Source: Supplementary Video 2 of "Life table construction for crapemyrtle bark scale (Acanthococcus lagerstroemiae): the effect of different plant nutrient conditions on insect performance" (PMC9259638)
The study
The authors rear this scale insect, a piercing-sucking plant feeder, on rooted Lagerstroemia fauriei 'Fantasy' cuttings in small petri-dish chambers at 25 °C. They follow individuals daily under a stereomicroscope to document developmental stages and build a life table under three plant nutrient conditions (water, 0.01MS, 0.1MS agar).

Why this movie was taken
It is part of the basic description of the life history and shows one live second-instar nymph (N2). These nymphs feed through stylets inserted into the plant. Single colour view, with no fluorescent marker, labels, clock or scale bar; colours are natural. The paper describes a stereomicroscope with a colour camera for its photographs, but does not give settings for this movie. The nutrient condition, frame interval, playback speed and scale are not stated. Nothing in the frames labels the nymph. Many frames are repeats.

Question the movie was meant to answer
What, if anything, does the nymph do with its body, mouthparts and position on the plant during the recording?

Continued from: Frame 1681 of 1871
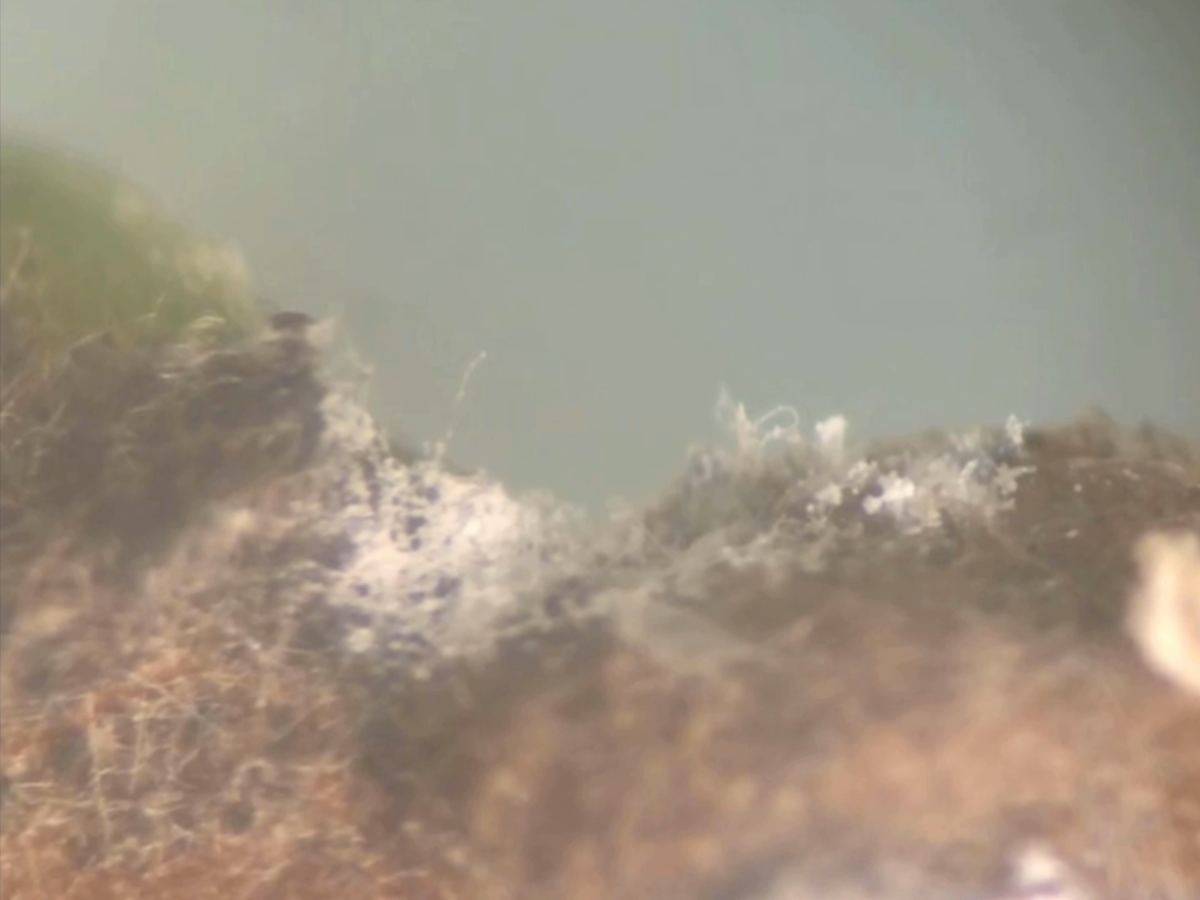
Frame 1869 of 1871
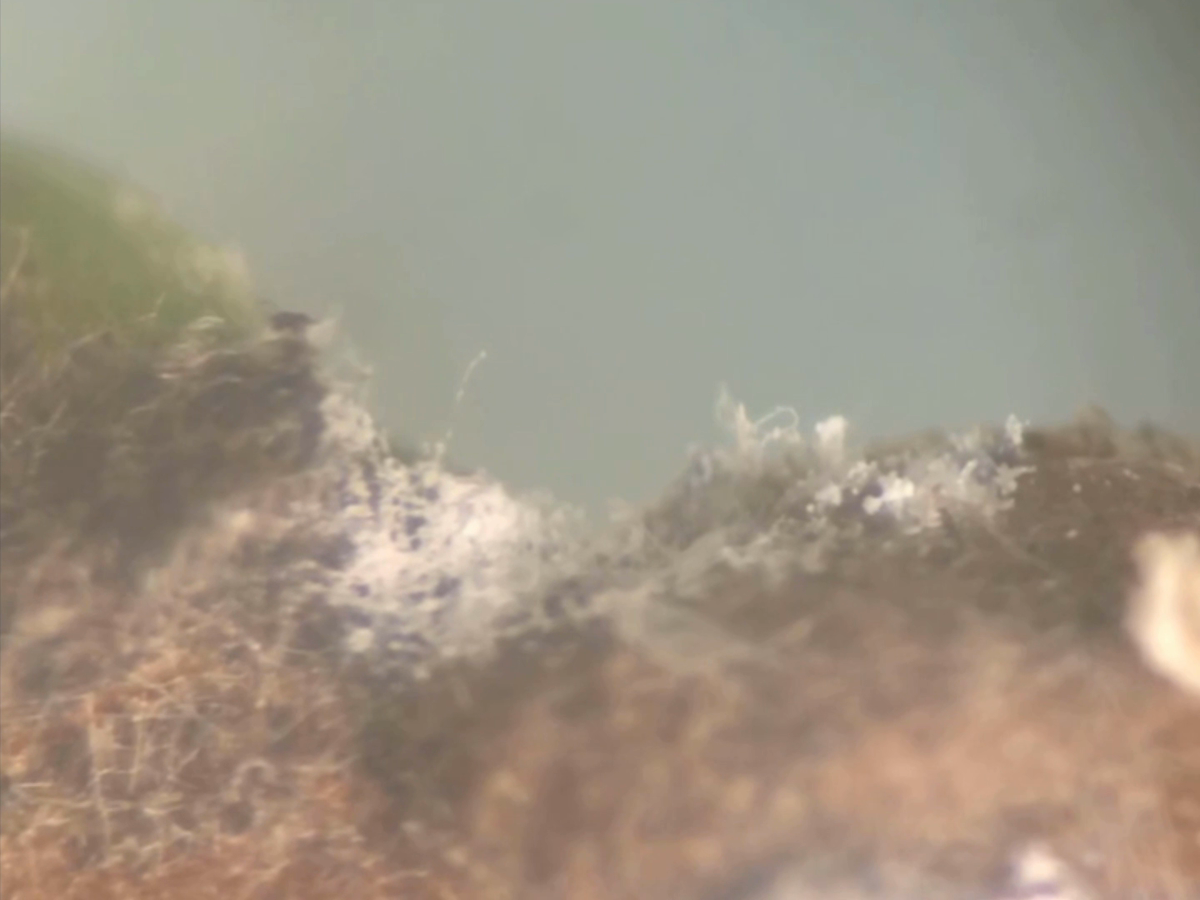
The nymph does not return, and nothing moves at the vacated site through this last interval. The looped wax threads, the clumps beyond them and the lower waxy patch all hold their positions, as inert secretion would once no muscle or leg moves the cuticle beneath it. Such fine, free-standing threads would probably sway in a draught, so their stillness supports the earlier rocking being the nymph's own work. The lower patch has never moved on its own, which favours a wax or fibre mat, but a settled insect beneath it is not excluded.

Overall, the movie shows a second-instar nymph that rocks, pivots, rears on its legs and then leaves, so this stage was not permanently fixed in place. From other work, nymphs of this species disperse for a day or two after each moult and then settle again (PMC5198226). The authors' own title for the movie says that the nymph is retracting its stylets and becoming mobile. The rocking fits that account, but no stylet or labium is identified in these frames, so withdrawal rests on their reading and on the nymph's departure. What prompted it, whether light, handling, a recent moult or a poor feeding site, is unknown.

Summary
The nymph is a wax-coated sap feeder. From other work, its stylets reach plant tissue from the underside of the head, and this species can ingest phloem or xylem sap for days without withdrawing them (PMC9224517). Body-wall muscles and legs bend and lift the trunk, while gland-secreted wax filaments ride passively on the cuticle.

The nymph rocks in place from the start until about frame 605, in strokes of up to about a twentieth of its visible length, with only short still spells such as 421–429. A longer pause follows, to about 673. Between then and 737 it pivots, lifts its far slope off the bark and becomes compact and nearly end-on, showing orange-brown limbs. It rocks and rears around that spot through 1445, at times propped on a bent leg (about 1109–1149), with fine strands stretching to the bark. It rears again near 1465, slips behind the ridge, and between about 1529 and 1569 passes beyond the far tuft and out of view. At 1869 the site is empty, with motionless wax left behind. Frame interval is unknown, so durations and rates in real time cannot be given.

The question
The movie answers the question for body and position. The nymph rocks (237, 421, 461–473, 625), pauses (about 605–673), pivots (737), rears repeatedly on its legs (973–1445) and leaves. Its departure can be followed almost frame to frame, with the same bright crest tuft leading, so the insect that passes the far tuft is the one that rocked. Legs braced on the bark make walking the likely means, though steps during the exit are blurred. For the mouthparts the frames alone give no firm answer. The authors title this movie as a nymph retracting its stylets and becoming mobile, and the sequence fits. A pale strand between body and bark, seen from about 1193 to 1237, could be the stylet bundle or a wax thread; its later disappearance does not tell the two apart. Any inserted stylets must be out once the nymph has gone.

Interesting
First, long rocking, pivoting and rearing precede a very quick departure. The effort might free stylets, claws or stuck wax, or be a response to light or handling. I am confident of the sequence but not its purpose. Electrical penetration recording, already used on this species (PMC9224517), combined with side-view filming under dim and bright light, would show when the stylets leave the tissue relative to the rocking.

Second, strands stretched as the body lifted, and threads sprang into loops beside the site as it left. The coat may stick to bark, helping hold the nymph but costing effort and wax when it moves. I am fairly confident wax was left, but not that it anchors. Weighing wax before and after moves, or measuring detachment force with and without wax, would test this.

Third, the lower waxy patch never moved independently, even as its neighbour left. It could be a wax or fibre mat, perhaps marking an earlier settling site, or a settled insect. I lean weakly toward a mat. Gently lifting it to look for cuticle, and wax chemistry, would decide.

